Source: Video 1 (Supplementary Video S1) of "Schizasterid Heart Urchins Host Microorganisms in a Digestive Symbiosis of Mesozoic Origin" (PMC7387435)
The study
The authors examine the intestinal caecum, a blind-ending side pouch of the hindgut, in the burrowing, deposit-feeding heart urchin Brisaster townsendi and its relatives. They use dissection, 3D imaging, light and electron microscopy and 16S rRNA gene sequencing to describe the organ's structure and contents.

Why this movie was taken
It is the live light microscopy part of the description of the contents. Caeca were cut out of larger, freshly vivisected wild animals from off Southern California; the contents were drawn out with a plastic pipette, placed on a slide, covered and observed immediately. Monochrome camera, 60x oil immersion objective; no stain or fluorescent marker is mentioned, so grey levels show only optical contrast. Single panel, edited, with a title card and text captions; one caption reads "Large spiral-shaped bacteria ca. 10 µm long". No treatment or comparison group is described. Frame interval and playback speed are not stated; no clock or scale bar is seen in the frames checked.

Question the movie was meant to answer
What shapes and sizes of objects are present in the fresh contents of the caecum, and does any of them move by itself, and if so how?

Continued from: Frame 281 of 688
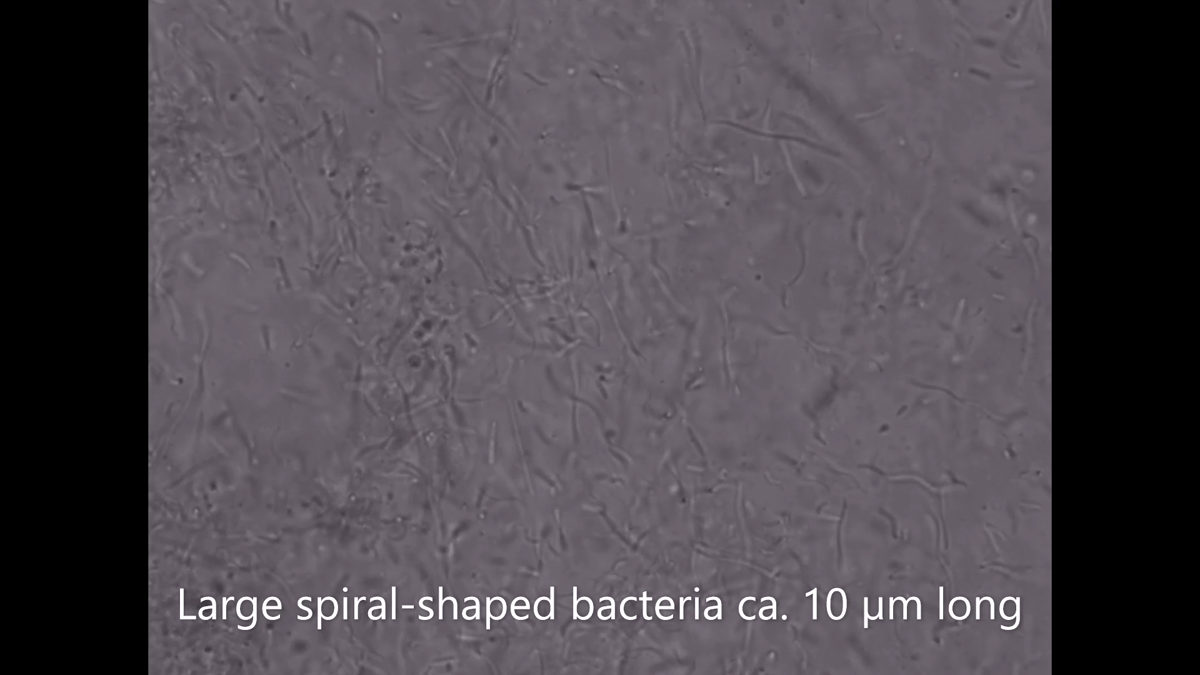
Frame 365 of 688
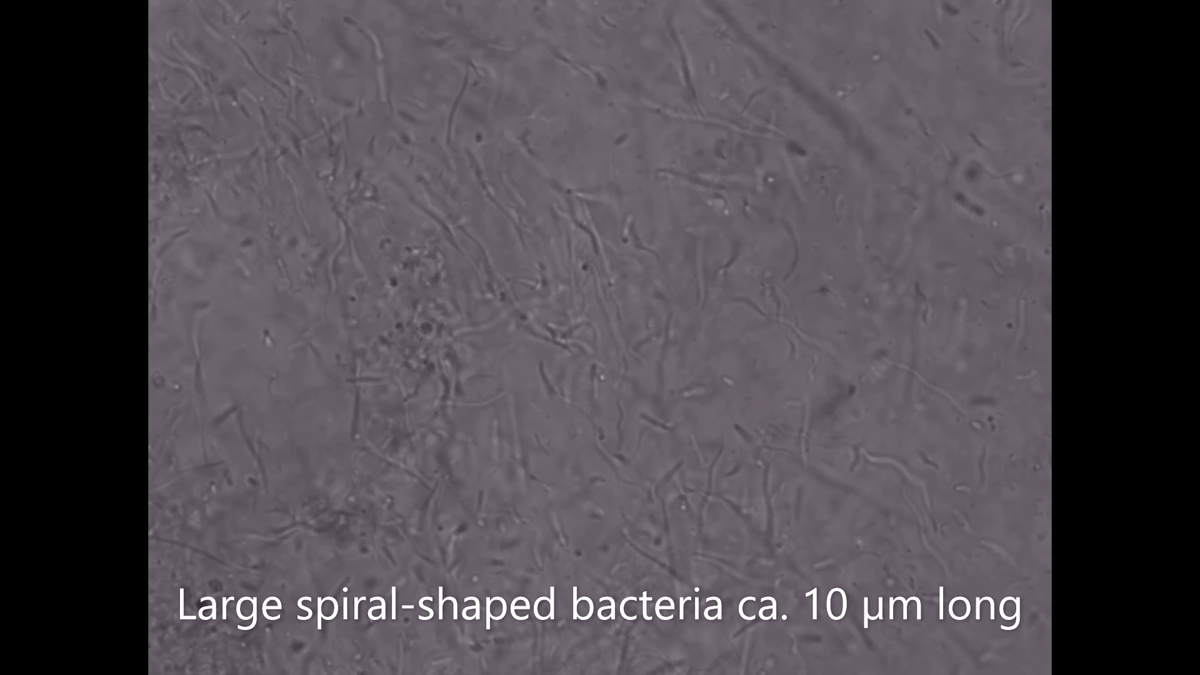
The caecal fluid proves to be a layered community, with different cells filling different depths, and most of what changes here comes from looking through those layers. The clump and its tangle blur together while a broad, straight fibre sharpens and other filaments appear on the far side; then the clump comes back close to its original place, and the fibre blurs again. Refocusing explains this swap better than a population swimming away and back. The clump's cells are probably held by matrix or crowding.

The depth regained is near the first one but not the same: the clump's granules and short rods are differently sharp, and the undulating wavy cell of the far side is not recovered. The open fluid also lurches one way, back, and forward again during the refocusing, then keeps creeping past the clump on the far side, so cells and particles at some depths are being carried.

At the new depth, a short rod beyond the fibre looks segmented, perhaps a dividing cell or short chain, though its contrast reverses with focus. With focus and flow both changing, no swimming path can be claimed in this interval.

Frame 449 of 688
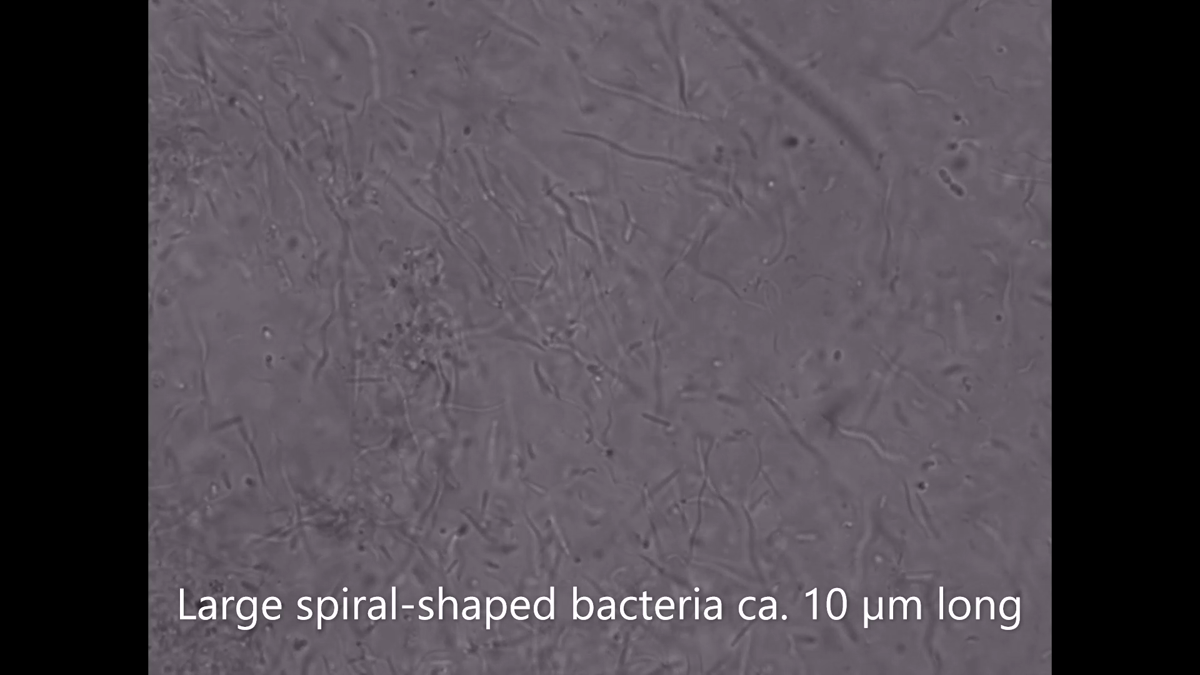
One of the community's long, slender cells now swims with a visible body wave. Between the central clump and the broad straight fibre, two filaments slide along their own axes toward the clump's side of the field. In the lower one, from about frame 403, shallow bends run steadily from the leading end to the trailing end, about one cycle every four pictures. Waves running backward push a cell forward, as when turning flagella drive undulation of a spirochete's body (PMC7225975) or when a spiral cell rolls about its axis. No flagellum is resolved, and the flat view cannot separate those two.

Flow is present too. A dark granule lying between the two filaments drifts steadily, but less than half as far as the lower filament and on a different heading, so drift explains only part of the filament's advance. The upper filament shows no clear wave and could be carried to a larger extent. A third, kinked filament below them retreats the same way. A nearby curved cell and a bright granule barely move; they are probably settled on the glass and so do not report the flow.

The segmented rod drifts roughly the same way and turns, resolving into about three joined units, as in a short chain or dividing cell. The clump stays put, probably held by matrix or crowding.

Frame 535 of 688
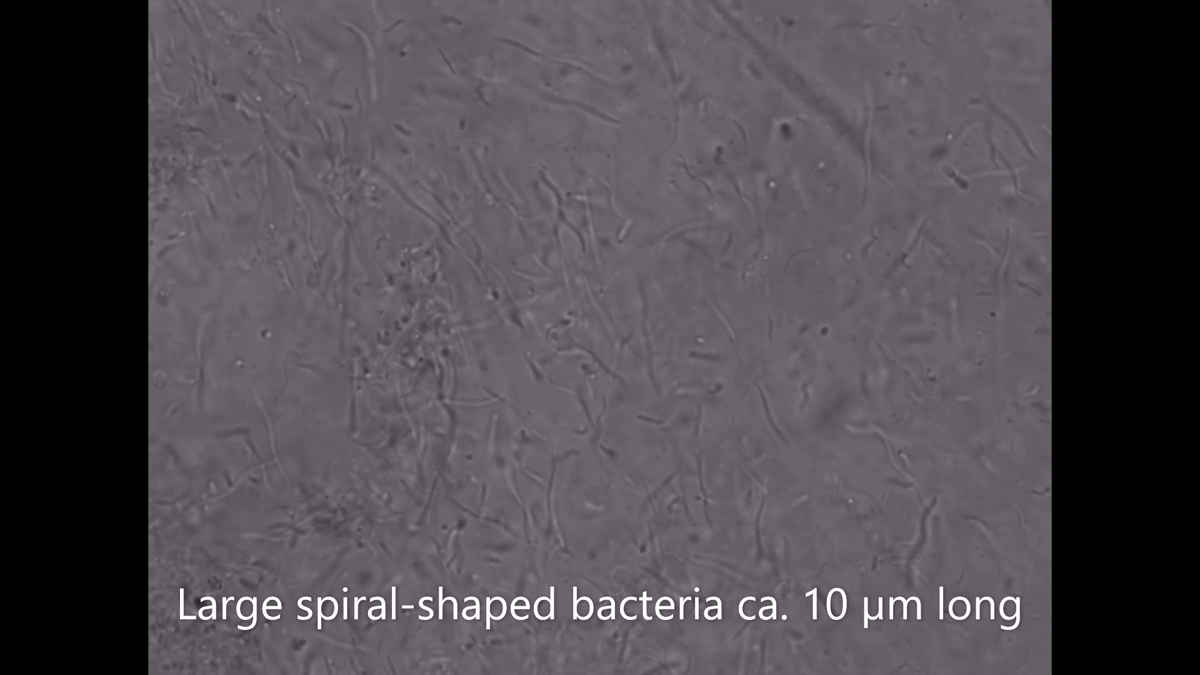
Long, slender cells keep travelling through fluid that is itself creeping, so swimming has to be separated from drift. The lower of the two filaments above the clump goes on sliding along its axis, with bends still running from its leading to its trailing end, so it remains the clearest swimmer; the granule between the pair drifts about half as fast and at an angle to it.

Beneath the tip of the broad fibre, a thin filament slides along its own axis toward the fibre, slowly at first and farther late on, pulling away from a small curved cell near its trailing end. Beyond the fibre, however, a small granule and a wavy cell drift nearly as far over the same period, so distance alone does not prove that this filament swims. Its heading is more telling: it follows its own long axis, well away from the slanting course of the drifting granule. Swimming or gliding is therefore likely but not certain. Bright granules and small cells that hardly move nearby are probably settled on the glass.

The segmented rod, drifting earlier, now nearly holds its place. Lower down, two filaments lined up end to end come to look separate, probably by sliding, since no division is resolved. A thick, wavy cell becomes distinct near the caption, consistent with a spiral form.

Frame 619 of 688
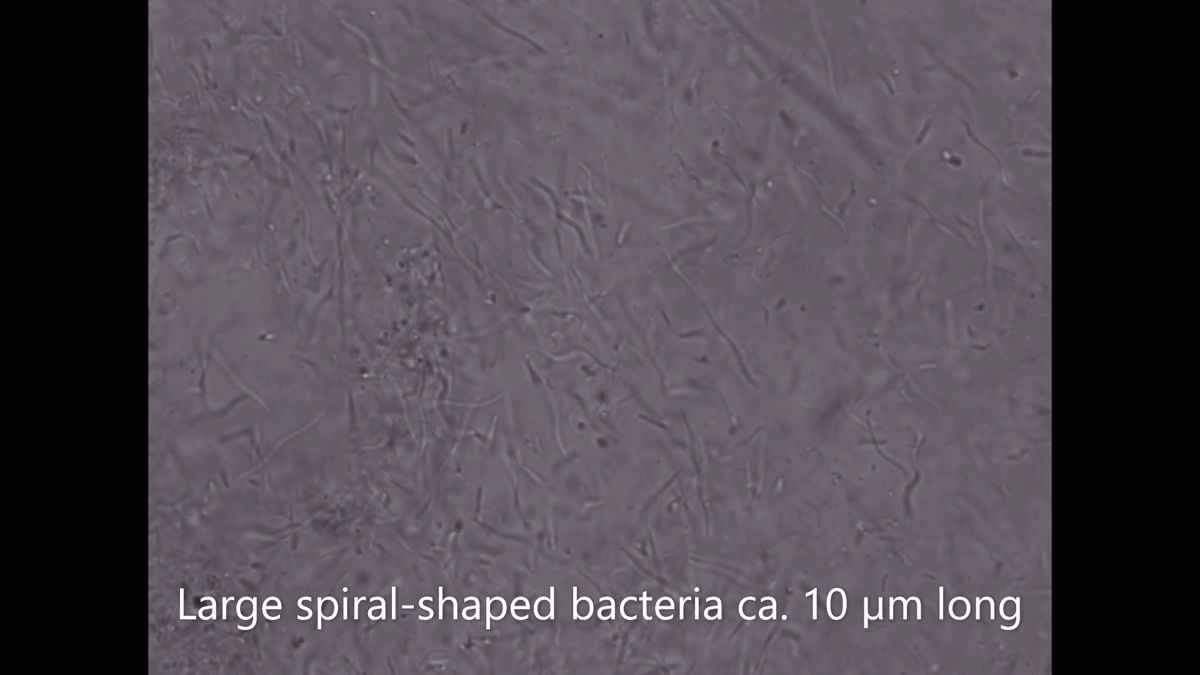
Two wavy cells now swim plainly, and one shows the body wave that drives it. The thick wavy cell near the caption advances along its own length by about three quarters of a body while its bends run smoothly from the leading to the trailing end, about one cycle every eight or nine pictures. A small cluster of granules beside it moves less than half as far. The bends slip backward even relative to the glass, so the cell advances less than one wavelength per cycle, as expected of a body pushing against fluid that gives way. Rolling of a stiff spiral and undulation of a flexible one both fit, and no flagellum is resolved.

A second wavy cell emerges faintly in the open fluid on the far side, sharpens, then advances along its length past the small curved cells toward the broad fibre, covering about one body length. It goes roughly four times as fast as a drifting granule nearby. Its shape alternates from picture to picture, probably from a faster body wave than the recording follows well.

A slender cell also slides toward the segmented rod before fading, and the filament beneath the fibre's tip continues across it. All head broadly the same way as the drifting granules, so weak flow adds to their motion. The segmented rod barely travels but looks shorter, probably tilting toward end-on. The central clump stays put.

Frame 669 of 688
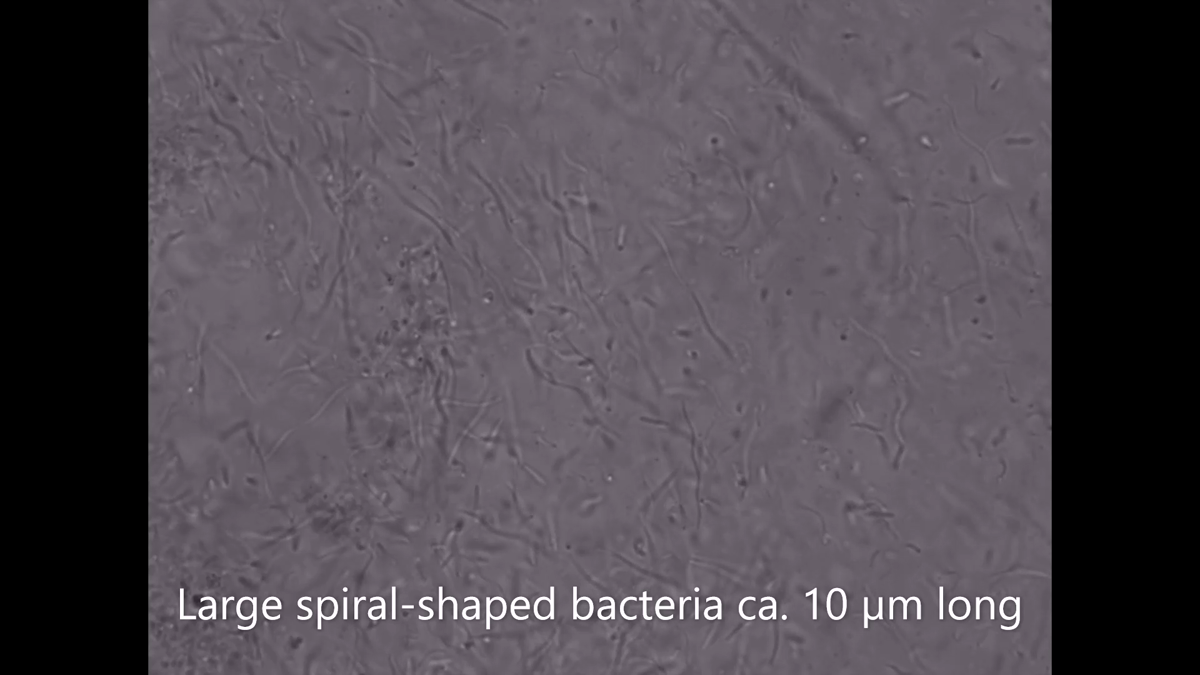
Both wavy cells keep swimming. The one beside the broad fibre moves steadily toward it along its own length and is crossing it by the end, going several times as far as the granules that drift near it. The thick wavy cell near the caption advances by roughly half a body, and its bends keep running from its leading to its trailing end at about the same pace as before, one cycle in about eight pictures. A wave this regular, kept up while the cell gains ground on its surroundings, is what propulsion looks like and is not expected of a passively carried filament. The upper end fades in places, as it leaves the focal layer.

Passive motion is still present: beyond the fibre, a short rod swings around and brightens, probably tilting through focus, and other rods and granules creep the same way as the swimmers. That shared heading probably reflects flow, or conceivably taxis along a chemical gradient such as oxygen, which this movie cannot test. Granules that hardly shift are probably settled on the glass. The clump stays anchored.

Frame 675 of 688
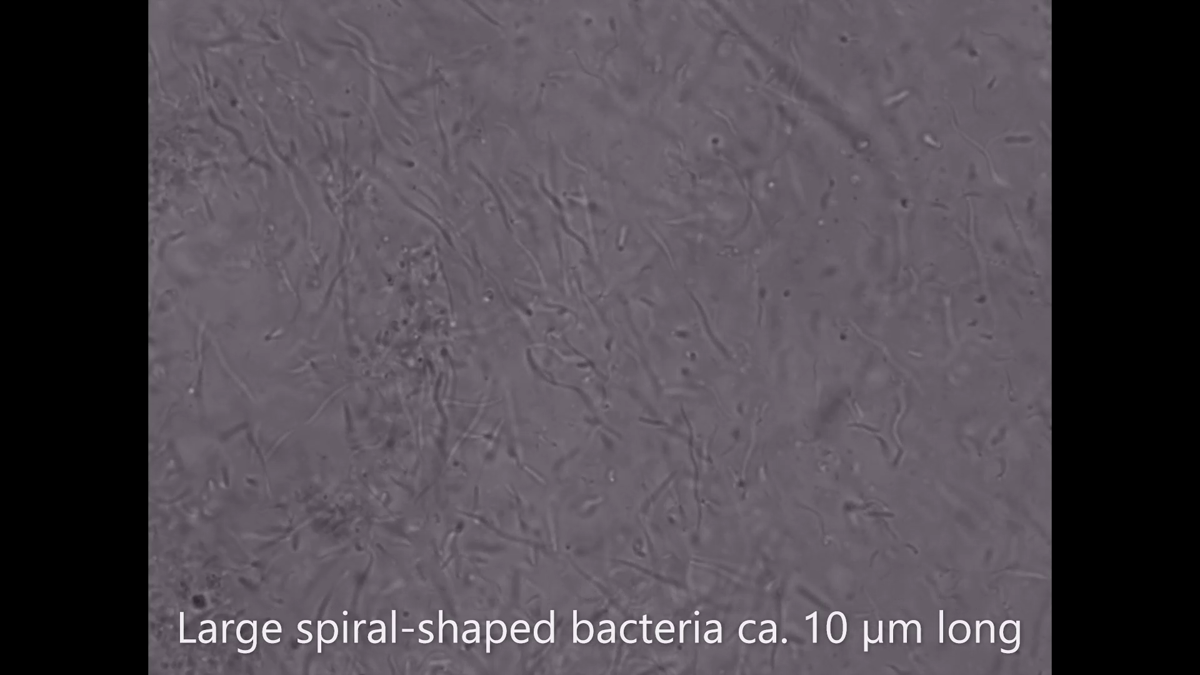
The caecal community mostly holds still, because only one new picture is recorded before the image freezes for the rest of the movie. The changes in it fit small slides and tilts of individual cells. Between the clump and the far side, two slender cells that had nearly touched end to end now have a clear gap. The thicker one stays where it was, while the near end of the thinner one is no longer visible, so it has probably slid back or tipped out of focus. No division is seen. Beyond the broad fibre, a bright granule now looks more like a short rod, as expected if a cell is turning to lie flatter.

Both clumps, their attached-looking filaments and the nearby granules keep their places. One step is too little to judge flow or swimming, so the earlier case for wavy cells driven by a body wave stands and gains nothing here. The dark body near the lower clump was uncovered by the sliding caption; it did not arrive.

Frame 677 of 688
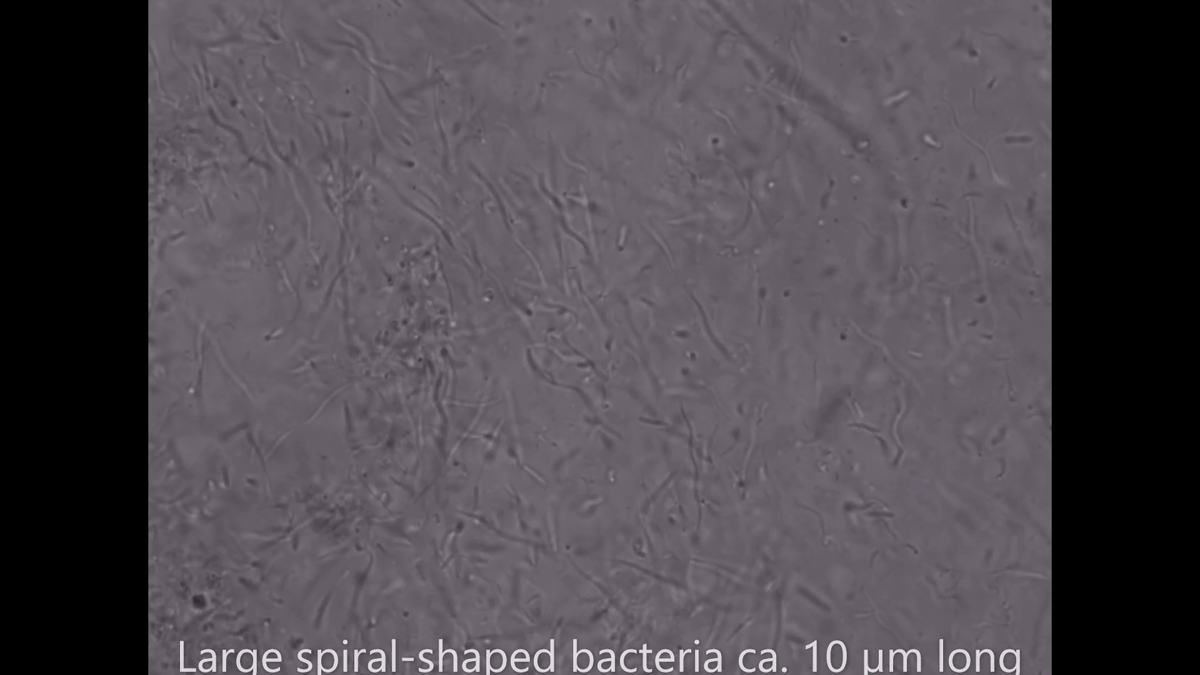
Nothing can be learned about the caecal cells over these two frames, because the same final picture is being held while the caption slides away. The wavy cells, the rods and bright granules beyond the broad fibre, both clumps and the two slender cells that had just separated are therefore exactly as before, and their stillness is not biological.

This freeze does not mean that the swimmers have stopped or that the clump has become more stable. The slender filaments and the short, thick, dark rod that now show near the lower edge were uncovered as the caption slid away, so they are more of the same mixed community and not new arrivals.

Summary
The caecum is a blind side pouch of the hindgut. Such a pouch probably shelters microbes from the sediment stream passing through the main gut, though this movie shows only the withdrawn fluid. A title card hides the contents until after frame 207. By frame 211, the fluid is seen crowded with short rods, curved cells, long wavy filaments, granules and tangled clumps, with few obvious mineral grains. The first picture is held until just before 231. From then to 275 most cells stay put, but a wavy cell on the far side sends waves along its body without travelling, and a short S-shaped cell slides along its own length. A shared shift and refocusing follow (275 to about 335) and end at a slightly different depth. From 365 to 669 the open fluid creeps steadily past the anchored clump, carrying granules and rods. Several long cells advance lengthwise faster than that drift; in the two clearest, a slender filament (403–473) and a thick wavy cell (541–669), bends run from the leading to the trailing end as the cell advances. The last picture is frozen from 675 onward.

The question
The movie answers largely. Shapes are clear: straight rods, curved cells, long wavy filaments, granules and clumps. Sizes are weaker: the authors' caption gives about 10 µm for the large spirals, but without a scale bar other cells can only be compared with one another; the slender swimming filament is about one and a half times as long as the thick wavy cell. Some cells do move by themselves. The best evidence is the regular backward-running body wave at 403–473 and 541–669, absent from still cells, with advance more than twice that of nearby drifting granules. A second wavy cell (581–669) travels several times faster than the granules. The filament under the broad fibre's tip is less certain, because a granule drifts nearly as far. The wave shows rolling or undulation of the body; flagella are not resolved, and true speeds are unknown because the playback rate is not stated. Many cells do not visibly travel.

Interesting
First, the body wave narrows the mechanism. Spirochetes swim by rolling or undulating a body driven by internal flagella, whereas in externally flagellated bacteria the body counter-rotates against the flagellum (PMC7225975); a spiral body turning that way could look similar. In another heart urchin, *Abatus agassizii*, spirochetes dominate the gut tissue but not the gut content (PMC7058685), so they are a reasonable guess here. Confidence is high in the wave, low in the lineage. Faster imaging with flagellar and membrane stains, and fluorescence in situ hybridization, would decide.

Second, the far-side wavy cell undulates in place at 229–275. It may be caught at one end, so a still position does not mean an inactive cell. The central clump likewise keeps its place from 211 to 677, apart from refocusing and small shared shifts. It could be a biofilm fragment or microbes on host mucus, but coverslip pressure could also trap cells. Confidence is high in its persistence, low in its cause. Matrix and mucin stains, enzyme digestion and sections of intact caecum would test this.

Third, most travelling cells share the heading of the drifting granules (365–669), so flow probably accounts for the common direction, and swimming adds to it. Taxis, perhaps along an oxygen gradient, is a guess with low confidence. Tracking cells beside inert beads in sealed, oxygen-free chambers would separate them. The S-shaped cell before 281 moves roughly opposite to the later drift, so not every swimmer follows it.

